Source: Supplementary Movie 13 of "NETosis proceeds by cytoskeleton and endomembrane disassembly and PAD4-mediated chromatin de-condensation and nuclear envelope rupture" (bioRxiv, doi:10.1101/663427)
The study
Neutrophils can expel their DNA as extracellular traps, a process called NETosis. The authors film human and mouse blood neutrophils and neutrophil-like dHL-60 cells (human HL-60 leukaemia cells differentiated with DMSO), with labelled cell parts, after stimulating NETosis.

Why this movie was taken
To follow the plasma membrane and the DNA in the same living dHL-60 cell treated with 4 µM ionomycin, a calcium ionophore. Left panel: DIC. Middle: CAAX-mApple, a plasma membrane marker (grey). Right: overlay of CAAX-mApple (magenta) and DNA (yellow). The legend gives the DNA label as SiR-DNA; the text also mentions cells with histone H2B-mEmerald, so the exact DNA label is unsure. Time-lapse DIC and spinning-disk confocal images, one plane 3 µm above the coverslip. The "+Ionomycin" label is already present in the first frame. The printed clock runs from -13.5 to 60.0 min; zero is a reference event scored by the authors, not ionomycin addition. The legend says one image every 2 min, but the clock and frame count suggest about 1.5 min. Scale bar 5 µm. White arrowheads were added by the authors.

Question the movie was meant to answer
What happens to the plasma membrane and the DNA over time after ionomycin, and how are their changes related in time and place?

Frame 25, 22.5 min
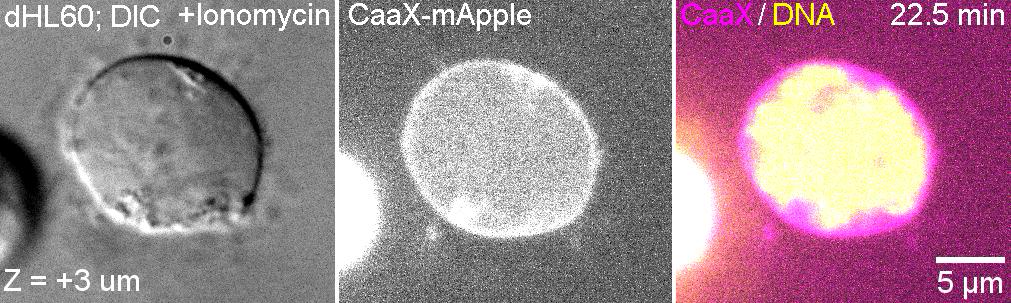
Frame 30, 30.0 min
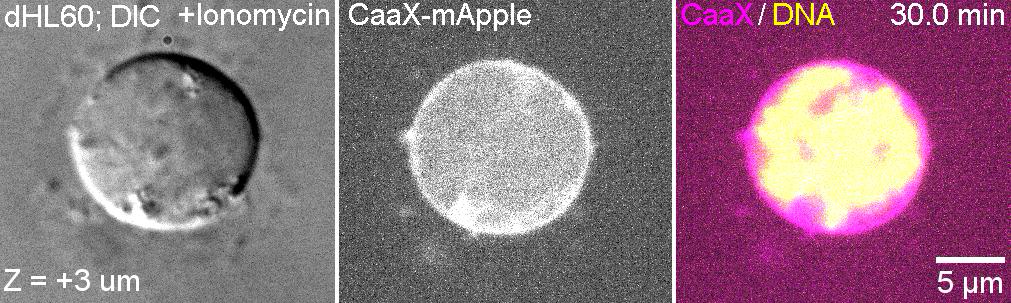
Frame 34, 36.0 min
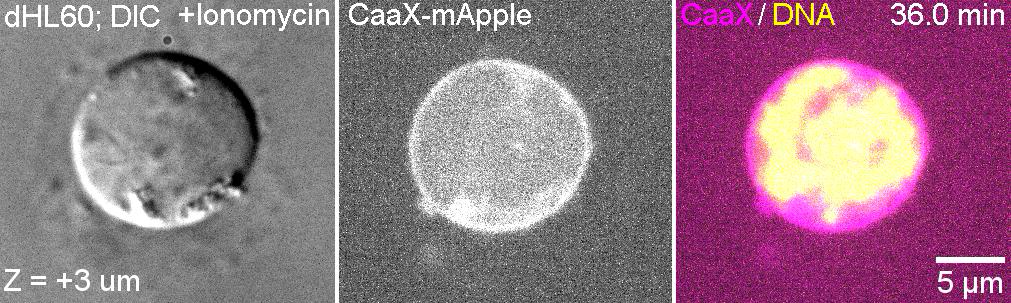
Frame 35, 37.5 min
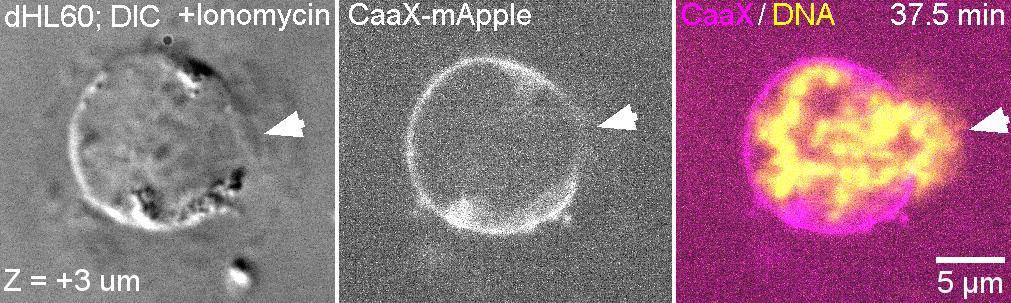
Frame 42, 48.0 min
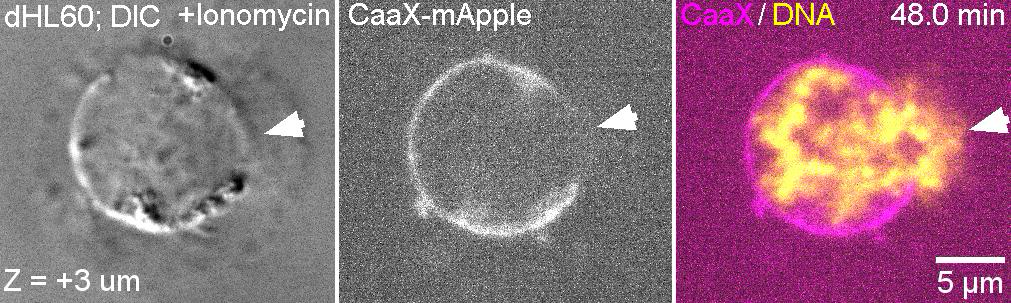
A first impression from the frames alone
Chromatin across the whole cell becomes a coarse strand mesh in the same 1.5 min interval as the local membrane opening. Frames show: at 36 min DNA is a nearly uniform saturated fill. At 37.5 min it is dimmer and broken into thick strands and holes everywhere, including 10 µm or more from the opening, and this mesh then barely changes to 60 min. Established: chromatin compaction depends strongly on divalent cations and crowding. Inference: losing cytosol and admitting medium may collapse loosened chromatin into a stiffer network. That could also explain why the plume stalls at about 3 µm: the event that lets DNA out would set the gel. A competing reading is that saturation, or a diffuse pool of dye or tagged histone, hid an existing mesh until rupture.

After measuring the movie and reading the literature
Chromatin framework existed earlier; bright display hid it
In the one cell filmed, the coarse DNA framework that seems to appear when the cell bursts was already present at least 13 minutes earlier and was mostly hidden by an overbright display, although some finer sharpening at the burst cannot be excluded.

No unsaturated DNA image exists for the 12 minutes before rupture, and this is one cell with one rupture, so the exact chromatin state just before the event cannot be seen. What can be shown is narrower.

When this ionomycin-treated dHL60 cell opens its plasma membrane, its chromatin seems to turn in one 1.5 min step from a smooth mass into a mesh. On screen the change is real: clipped DNA pixels fall from 50% to 13% with constant background, texture contrast doubles, and the far flank is included. In the same frame the interior CAAX signal falls from 81 to 19, so the cell really does lose contents. The mesh is then stable, with a drift-corrected correlation of 0.91 at 60 min.

The coarse pattern, however, is not new. Holes show through the saturated fill from 24 min at the positions of the later holes, and the post-rupture image predicts which pixels were saturated at 36 min with AUC 0.92 on the intact side, against a mean of 0.51 for rotated controls. The paper's Fig. 4A, apparently of the same cell, shows H2B-mEmerald in greyscale: the framework and its three main holes are plain at 24 min, over 13 min before rupture, while the overlay beneath is the same misleading fill as the movie. The first reader's own refutation criterion asked for the same strands and spacing at 34.5-36 min; this meets it for coarse holes only.

Some results limit this reading. A control in which the post-rupture mesh is smoothed by about half a micron fits the clipped frames equally well, so the movie cannot show whether fine strands existed earlier. Pure dimming over-predicts the earlier contrast in six of six comparisons. In Fig. 4A the 24 min branches look thicker and the holes greyer than at 38 min, though the panels are partly clipped and seem separately scaled. Rupture may therefore sharpen the framework, perhaps by removing diffuse histone; this is untested.

Collapse into a stiffer gel through ions or crowding is also untested. Divalent cations compact chromatin in permeabilised cells, but nothing here requires it, and the one other dHL60 release measured shows no texture jump, with a different label and a partly saturated display. The link to the stalled plume is likewise untested.

Verdict: the apparent sudden, global mesh formation is mainly a display artefact over a real drop in histone signal (probability 0.8); a modest real sharpening remains open.

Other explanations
1) Unmasking plus real sharpening by loss of diffuse histone or out-of-focus haze. For: holes fall (189 to 120 in the largest), soluble CAAX pool lost in the same frame, fits prefer an added haze, greyer holes at 24 min. Against: separately scaled and partly clipped panels; focus may differ. About 0.5, as an addition to the main explanation.
2) Ion- or crowding-driven collapse into a stiffer gel (first reader). For: Mg2+/Ca2+ compact chromatin in permeabilised HeLa cells (PMC3694102); finer strands at 38 min; the mesh is stable afterwards, 0.91. Against: the coarse framework predates rupture; no jump in the 1 other release measured; DIC gains no clear interior texture (SD 9.9 to 10.9; sensitivity of DIC to chromatin strands untested); the paper reports small-tracer entry before release (not measured in this cell). A contribution to fine sharpening is not excluded; about 0.07.
3) Focus shift. For: DIC correlation dips to 0.61 at 34-35 (0.74-0.85 before). Against: same DIC features and hole positions. About 0.05 as main cause, more as a contributor.
4) Display rescaling inside the movie. Against: constant background. Below 0.02.

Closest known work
Nearest: PMC6138659 (Neubert 2018, opened): chromatin fills the cell, then the membrane ruptures; in two PMA-type primary neutrophils shown with SiR-DNA, STED before rupture was almost uniform. Left as different here: a coarse H2B pattern before rupture in one dHL60 cell with ionomycin; label, cell and stimulus all differ. PMC3694102 (opened): Mg2+/Ca2+ compact chromatin in permeabilised HeLa cells; shows the proposed mechanism is possible, not that it happens here. PMC8933507 (opened): global chromatin patterns survive ionic swelling of isolated nuclei; not NETosis. PMC7132277, the published version of the source, could not be opened.

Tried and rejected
Recovering strands inside saturated areas by averaging and stretching: only holes near the clipping limit emerge. Linear fit on unsaturated pixels: biased by selection (r 0.37 over the whole disk). Clip simulation as proof of prior fine mesh: rejected after the smoothing control fitted as well. Earlier claim that the later mesh changes substantially: withdrawn, it was drift. Two scripts failed partway and were completed in a check. Figure pixels were not available to scripts, so Fig. 4A was compared by eye. CAAX values at frames 25 and 41 are corrupted by passing cells.

